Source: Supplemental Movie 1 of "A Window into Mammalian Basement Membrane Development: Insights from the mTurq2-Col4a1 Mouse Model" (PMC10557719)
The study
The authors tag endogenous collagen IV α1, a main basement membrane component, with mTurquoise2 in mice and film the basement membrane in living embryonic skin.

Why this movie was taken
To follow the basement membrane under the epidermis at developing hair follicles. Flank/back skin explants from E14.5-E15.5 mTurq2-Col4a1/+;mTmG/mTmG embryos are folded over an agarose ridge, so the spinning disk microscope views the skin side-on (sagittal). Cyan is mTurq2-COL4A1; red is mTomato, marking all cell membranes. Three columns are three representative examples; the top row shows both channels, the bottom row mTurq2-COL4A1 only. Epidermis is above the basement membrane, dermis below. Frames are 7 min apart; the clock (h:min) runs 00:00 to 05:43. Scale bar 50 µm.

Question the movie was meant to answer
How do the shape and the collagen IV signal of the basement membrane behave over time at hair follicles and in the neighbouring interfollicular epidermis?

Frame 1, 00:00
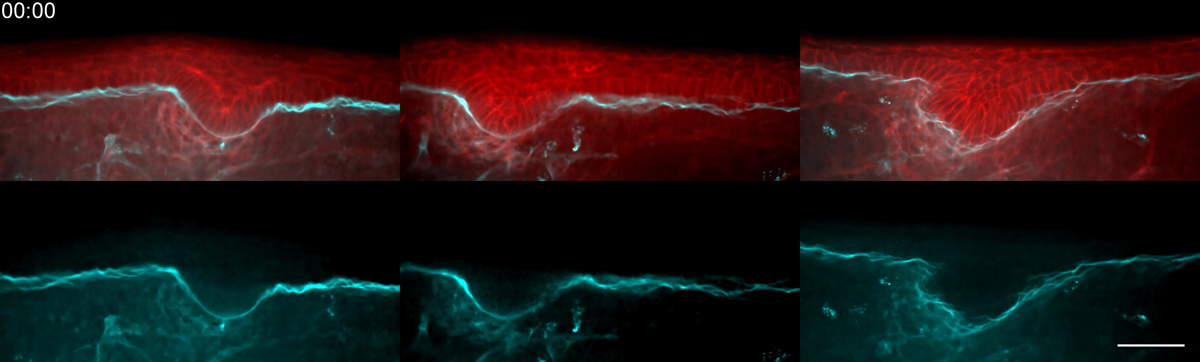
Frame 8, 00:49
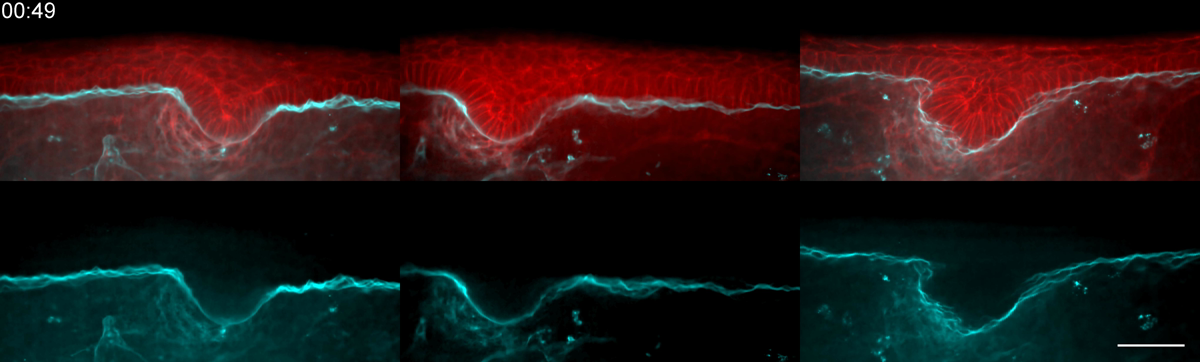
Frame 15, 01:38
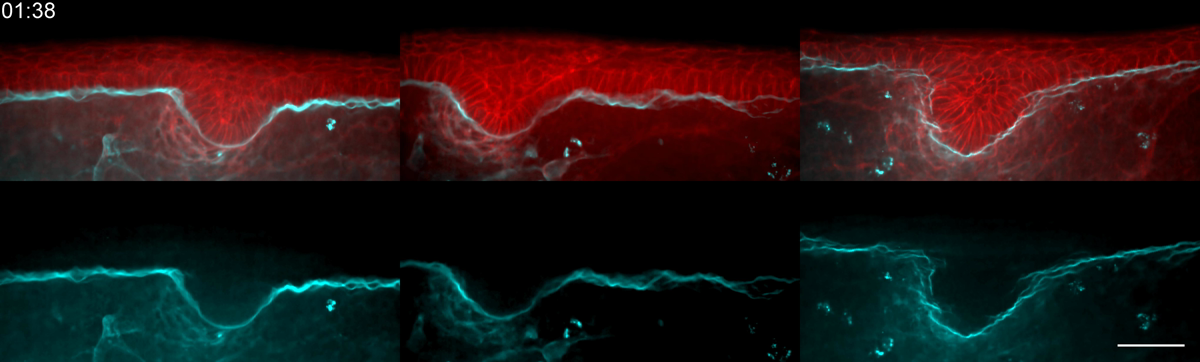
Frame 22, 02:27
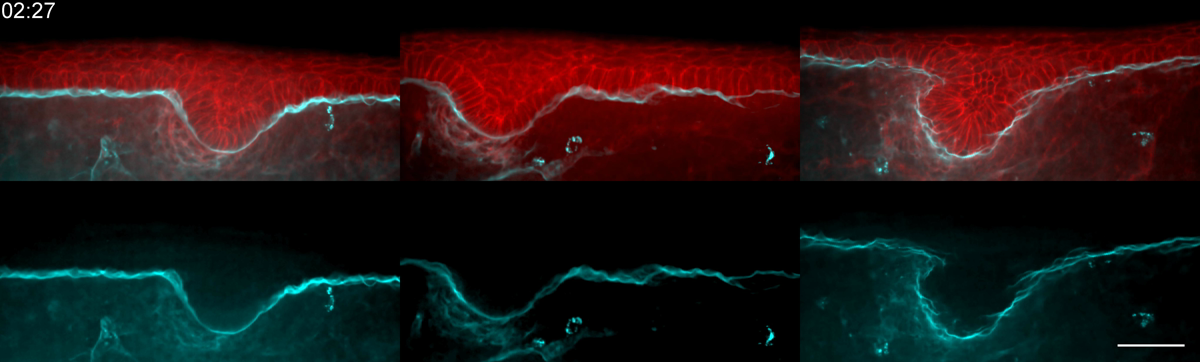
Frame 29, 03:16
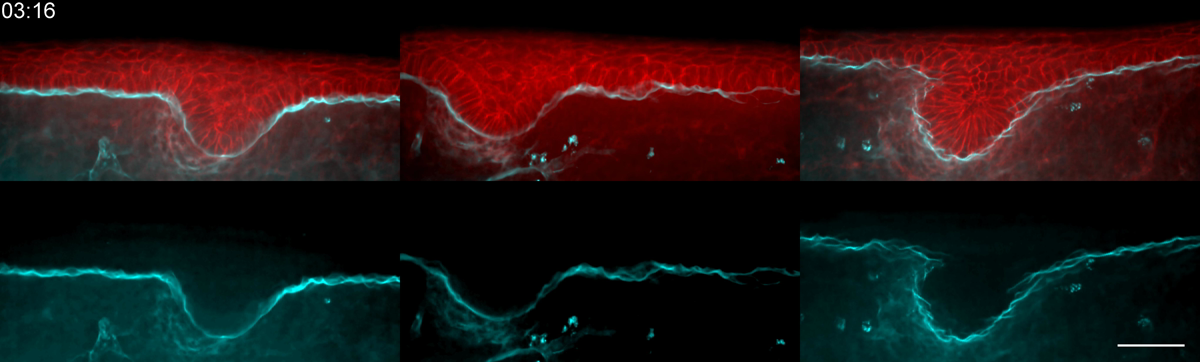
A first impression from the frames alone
Dermal collagen IV mesh is one-sided, and two buds have their steepest neck on that side. In all three examples the fibrous COL4A1 haze and mesh lie mostly along one flank and run partly under the tip; in the first and third buds that flank also has the sharp corner or hook. Embryonic back follicles are known to become planar polarised and tilted along the body axis. A lopsided condensate or matrix might brace one side so the bud leans or overhangs there. The frames show the asymmetry, not its order: the mesh is present at 00:00, before the first bud's corner sharpens by about 04:05. The examples may have been oriented alike by choice, and tissue light scatter or a tilted section could contribute.

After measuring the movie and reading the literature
Collagen mesh beside hair buds marks head-facing condensate
In three filmed mouse hair buds the collagen IV mesh close under the bud lies mainly on one flank, the head-facing side in the paper's labelled figure, where the bud's cluster of inducing dermal cells is already known to sit; whether the mesh holds the bud in its lean was not tested.

When a mouse hair bud pushes into the dermis, a cluster of fibroblasts, the dermal condensate, gathers against it. The first reader noticed that collagen IV mesh lies mostly on one flank of each bud, and proposed that it might brace the bud there. That mechanical idea could not be tested: the movie has no condensate marker, no perturbation and only three buds.

The asymmetry is real, within limits. In a band 7-22 µm below the basement membrane, fine texture is higher on the left flank in 3 of 3 buds and 20 of 21 time windows, while under neighbouring flat skin the median ratio runs the other way. One late window in the third bud is reversed. In the second bud the bias is reversed at 12-30 µm in all seven windows, where bright elongated and punctate structures lie lower right, and after division by membrane brightness it holds in only three of seven. Diffuse haze would not have been convincing, because in the first and third buds it follows a gradient across the field. The left flank has the steeper maximum slope in all three buds, and the third has an overhang.

One bud in a fixed planar z-stack offers an independent view: a one-sided crescent, with a ratio of at least 1.86 in the three most superficial slices over 36 measuring choices, but no consistent bias from slice 5 on. Its body axis is unmarked, and part of the crescent is the raised lip of the membrane.

The best explanation is already drawn in the source. Figure 5H outlines the mesh as a 'basket' around the condensate on the anterior flank in three stages, and Figure 5C shows the movie's first bud with anterior to the left. The text names the basket but, in the passages read, not its side. Condensate cells are known to become preferentially anterior and to occupy an anterior pocket (PMC6107334). Planar polarity driven epithelial movements are held to set the tilt (PMC10499026). A sharper anterior neck then follows from geometry (inference).

Bracing gets no positive support. In the first bud both flanks steepen by about 9 degrees, and the difference in mean slope shrinks. The mesh also seems to fade while the third bud's overhang persists, but this is weak evidence: the first bud's loss disappears after normalising to membrane brightness, and membrane-channel texture falls too in the third. Arhgef3 mutants link straight germs to vertical condensates (PMC12768271) without showing which causes which.

What is new is only a small quantification in three buds.

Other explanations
1. The basket braces one flank and causes the lean or overhang: about 0.08, untested. For: same side in 3 of 3 buds; mesh already present at 00:00. Against: column 1's two flanks steepen equally and mean-slope asymmetry falls; epithelial planar polarity driven movements already account for tilt (PMC10499026). Mesh thinning was considered as counter-evidence and is weak: column 1's fall (6.9 to 4.0) disappears after dividing by BM brightness (0.044 to 0.040), and in column 3 (0.041 to 0.028 with steady BM) red texture on that flank also falls (8.1 to 4.9), so focus, scatter or cell rearrangement could do it.
2. Optics (scatter, illumination gradient, tilted section) as the whole cause: about 0.05. For: haze bias matches its control in columns 1 and 3. Against: texture control is opposite; the planar z-stack shows a sharp crescent.
3. Layout by the authors: explains why all three point the same way on screen (A is left in Figure 5), not the asymmetry within each bud.
4. Vessels and punctate cells instead of condensate: likely deep in column 2; about 0.05 for the near-flank mesh, which encloses cells.

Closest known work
Nearest: PMC10557719 (source, opened) shows the same mesh on the same side, named as condensate basket; the side is drawn, but not stated in the passages read or quantified.
PMC6107334 (opened): Sox2+ condensate cells become preferentially anterior by stage II and occupy an anterior pocket at stage IV. Same asymmetry, in cells; my search of it for collagen returned only reference entries.
PMC12768271 (opened by search terms): controls have tilted germs with the condensate at the anterior tip; Arhgef3 mutants often have straight germs with a vertically aligned condensate (the 1.66-fold rise in straight germs was not significant). Couples the two without giving cause.
PMC10499026 (opened by search terms): planar polarity directed epithelial movements set follicle tilt, reversed in posterior rosette skin.
PMC11629887 (opened by search terms): eGFP-Col4a2 BM dynamics in hair follicles; no passage on anterior or one-sided mesh was returned.
PMC6768663 (opened by search terms): planar polarity and angled downgrowth.
Left as new: only the numbers for mesh side and neck slope in three buds.

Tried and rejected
Mean cyan haze as mesh measure: rejected in columns 1 and 3, gradient matches control. Unconstrained BM trace: jumped to deep structures in column 2, replaced. Selective sharpening of column 1's mesh-side corner: rejected, both flanks +9 deg. My own argument that the thinning mesh speaks against bracing: downgraded after normalising to BM brightness and checking red texture. One hand-set ring in the z-stack: replaced by 36 centre and width choices.

